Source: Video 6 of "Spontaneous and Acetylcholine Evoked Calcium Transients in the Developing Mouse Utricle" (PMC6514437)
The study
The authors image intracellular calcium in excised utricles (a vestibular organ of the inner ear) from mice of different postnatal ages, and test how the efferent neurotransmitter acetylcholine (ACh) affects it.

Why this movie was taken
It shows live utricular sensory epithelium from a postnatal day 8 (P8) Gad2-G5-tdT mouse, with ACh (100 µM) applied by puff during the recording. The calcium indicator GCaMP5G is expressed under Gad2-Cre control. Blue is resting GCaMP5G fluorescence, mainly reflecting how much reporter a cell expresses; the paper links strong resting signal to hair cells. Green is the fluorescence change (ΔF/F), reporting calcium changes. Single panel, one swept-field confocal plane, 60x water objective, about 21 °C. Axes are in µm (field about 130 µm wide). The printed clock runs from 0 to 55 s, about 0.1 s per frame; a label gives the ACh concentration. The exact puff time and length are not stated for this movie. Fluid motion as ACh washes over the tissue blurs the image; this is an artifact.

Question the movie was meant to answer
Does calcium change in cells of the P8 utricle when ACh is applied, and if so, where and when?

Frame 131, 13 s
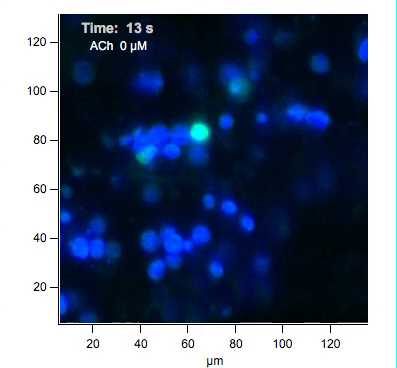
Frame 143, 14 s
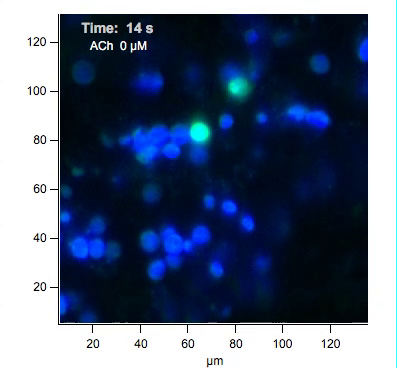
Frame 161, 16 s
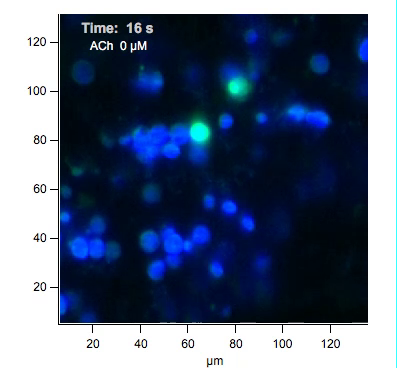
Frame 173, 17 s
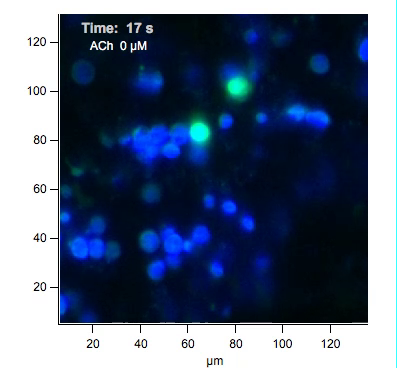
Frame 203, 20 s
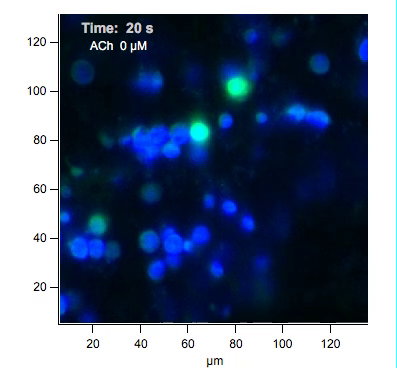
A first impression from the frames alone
One probable hair cell in a packed cluster gives a fast-rising, very slowly decaying calcium response after ACh while touching neighbours stay flat. Seen: ΔF/F fills the whole body in about 1 s, roughly 5.5 s after the ACh label came on. Its unsaturated margin falls from about 17 s, and the cell is still slightly raised at 55 s. All but one of the other labelled cells in the cluster stay near baseline. The earlier notes record that this cell was flat for a minute in a companion recording without ACh. Known: brief α9 nicotinic entry should begin soon after ACh arrives and end quickly, whereas muscarinic Gq-IP3 release can lag and outlast the agonist. Inference: cells a few µm apart should meet similar ACh, so the selectivity probably lies in receptors, stores or cell subtype.

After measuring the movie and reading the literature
One hair cell lights up after acetylcholine puff
After one puff of the nerve transmitter acetylcholine, one probable sensory cell in a tight cluster of the young mouse balance organ lit up with calcium for about half a minute while its immediate neighbours did not; the authors already report such responses in some hair cells at this age, and a single unrepeated puff cannot prove the cause.

Cause and mechanism come first because they are untested: there is no vehicle puff, repeat puff, P8 antagonist or tracer. Everything below is one cell, one puff, one movie.

In the P8 utricle, one well-labelled rounded cell at the right end of a packed cluster shows a large calcium rise after the acetylcholine puff. Display green goes from 75 at frame 108 to 240 at frame 116, then clips. The unsaturated halo rises in 2.8 s, peaks near 17 s, stays above half for 26 s and has 7 % left at 55 s, so the rise is less abrupt than '1 s'. The signal fills the blue soma, favouring a hair cell over an enclosing calyx. A soma about 8 µm away never exceeds its pre-puff level.

Several measurements weaken the reading. The delay from the label is 5.6 s, but the wash reaches the tissue at frames 75-90, so the lag is nearer 2-3 s with early events hidden by blur; it does not argue strongly against nicotinic entry. The cluster's other responder is a crescent at a cell edge that also fired without acetylcholine in Video 5, which I registered to this field (r=0.94). A small wedge beside the cell rises first, and it too fires without acetylcholine, then without recruiting the cell. Among 19 soma points visible in both recordings the score is 2 with acetylcholine against 0 without, which does not exclude chance (one-sided p about 0.24). The two other responding somata have no control or start late.

For evocation: the cell stayed flat for 60 s in Video 5. I put about 60 % on an acetylcholine-evoked event, 25 % on a spontaneous one and 12 % on the wash itself. Receptors, stores, subtype, refractoriness or chance cannot be separated as the source of selectivity.

The source paper covers this in kind. The Video 6 legend says acetylcholine evokes transients in hair cells, calyces and small domains at P8; Figure 8D states 'intense ACh evoked transients in some HCs'. Its P5 slow spontaneous group has half-width 17.7 s, and its P5 acetylcholine latency is 9.7 ± 7.1 s. Atropine block was shown at P14 in calyx-like structures, so a muscarinic/IP3 route here is inference. A 2021 paper by the same group states that route for specific vestibular hair cells. What is left unprinted is one cell's time course and its neighbour contrast.

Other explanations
1. Spontaneous slow event that happened to follow the puff, about 25 %. For: the crescent (Video 5 f21-58) and the wedge (f446-482) in this very cluster fire without ACh; Video 5 also has events off the soma points (peak about 190 near f275); onsets scattered; count p about 0.24. Against: 0 of 19 soma points did this in 60 s. 
2. Wash, mechanical or stress response, about 12 %. For: strong motion just before onset, no vehicle puff, fluid-jet negative only at P1. Against: one cell in the cluster; no direct test. 
3. Relay from the adjacent wedge, about 15 %, an indirect form of ACh effect, so overlapping the main explanation. For: wedge leads by about 1.5 s. Against: in Video 5 it fires alone (peak 89) and the soma stays at 53 or less; one trial, different display scaling. 
4. Focus, bleed or F-min artefact, below 2 %. Pre-puff green is not zero because the pixel minimum lies in the blur, and f86-108 is partly refocusing; the later rise is far above the pre-puff level and local. 
5. Calyx and not hair cell, about 8 %, about identity only. Filled profile argues against; a cap above or below the plane is possible. 
6. α9 entry as trigger: not excluded. From the blur (f75-90) the lag is about 2-3 s, and early entry would be hidden.
Unequal ACh delivery over 8 µm is unlikely but was not measured.

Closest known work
Nearest: PMC6514437 (source, opened). Same: some P8 hair cells give intense ACh-evoked transients, in this very movie. Left as new: only one cell's time course and its contrast with neighbours. PMC8455828 (Rabbitt & Holman 2021, passages opened): states muscarinic receptors trigger IP3-dependent release in 'specific vestibular hair cells', citing 2019 and 2020 papers; its own data are cochlear cells and vestibular support cells of neonates. PMC3676758 (passages opened): M2 muscarinic and α9 responses coexist in guinea-pig type II hair cells; patch clamp, calcium influx proposed and not store release. PMC10235202 (opened by keyword, nothing relevant returned; abstract in search says α9 is needed at efferent to type II synapses in mice). PMC11625566 and PMC5696599: search results only, not opened.

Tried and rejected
Duplicate or spliced frames: none; global steps at f151, 301 and 451 look like codec refreshes and do not make the event. Drift or focus: large at f75-100, cannot explain a lasting local rise. Saturation: soma clipped, so halo used. Automatic label detection failed, threshold too high; label times read from frames 52/53 and about 73. The registered upper-right cell fell outside Video 5's picture and was discarded, so that cell and the (107, 91) µm cell have no control. Fixed-threshold search in Videos 2 and 4 found nothing at bright-blue points; a local-maximum search found events in Videos 1, 5 and 7, so the P3 negative is weak. Wedge-to-cell relay: not sufficient in one Video 5 trial.

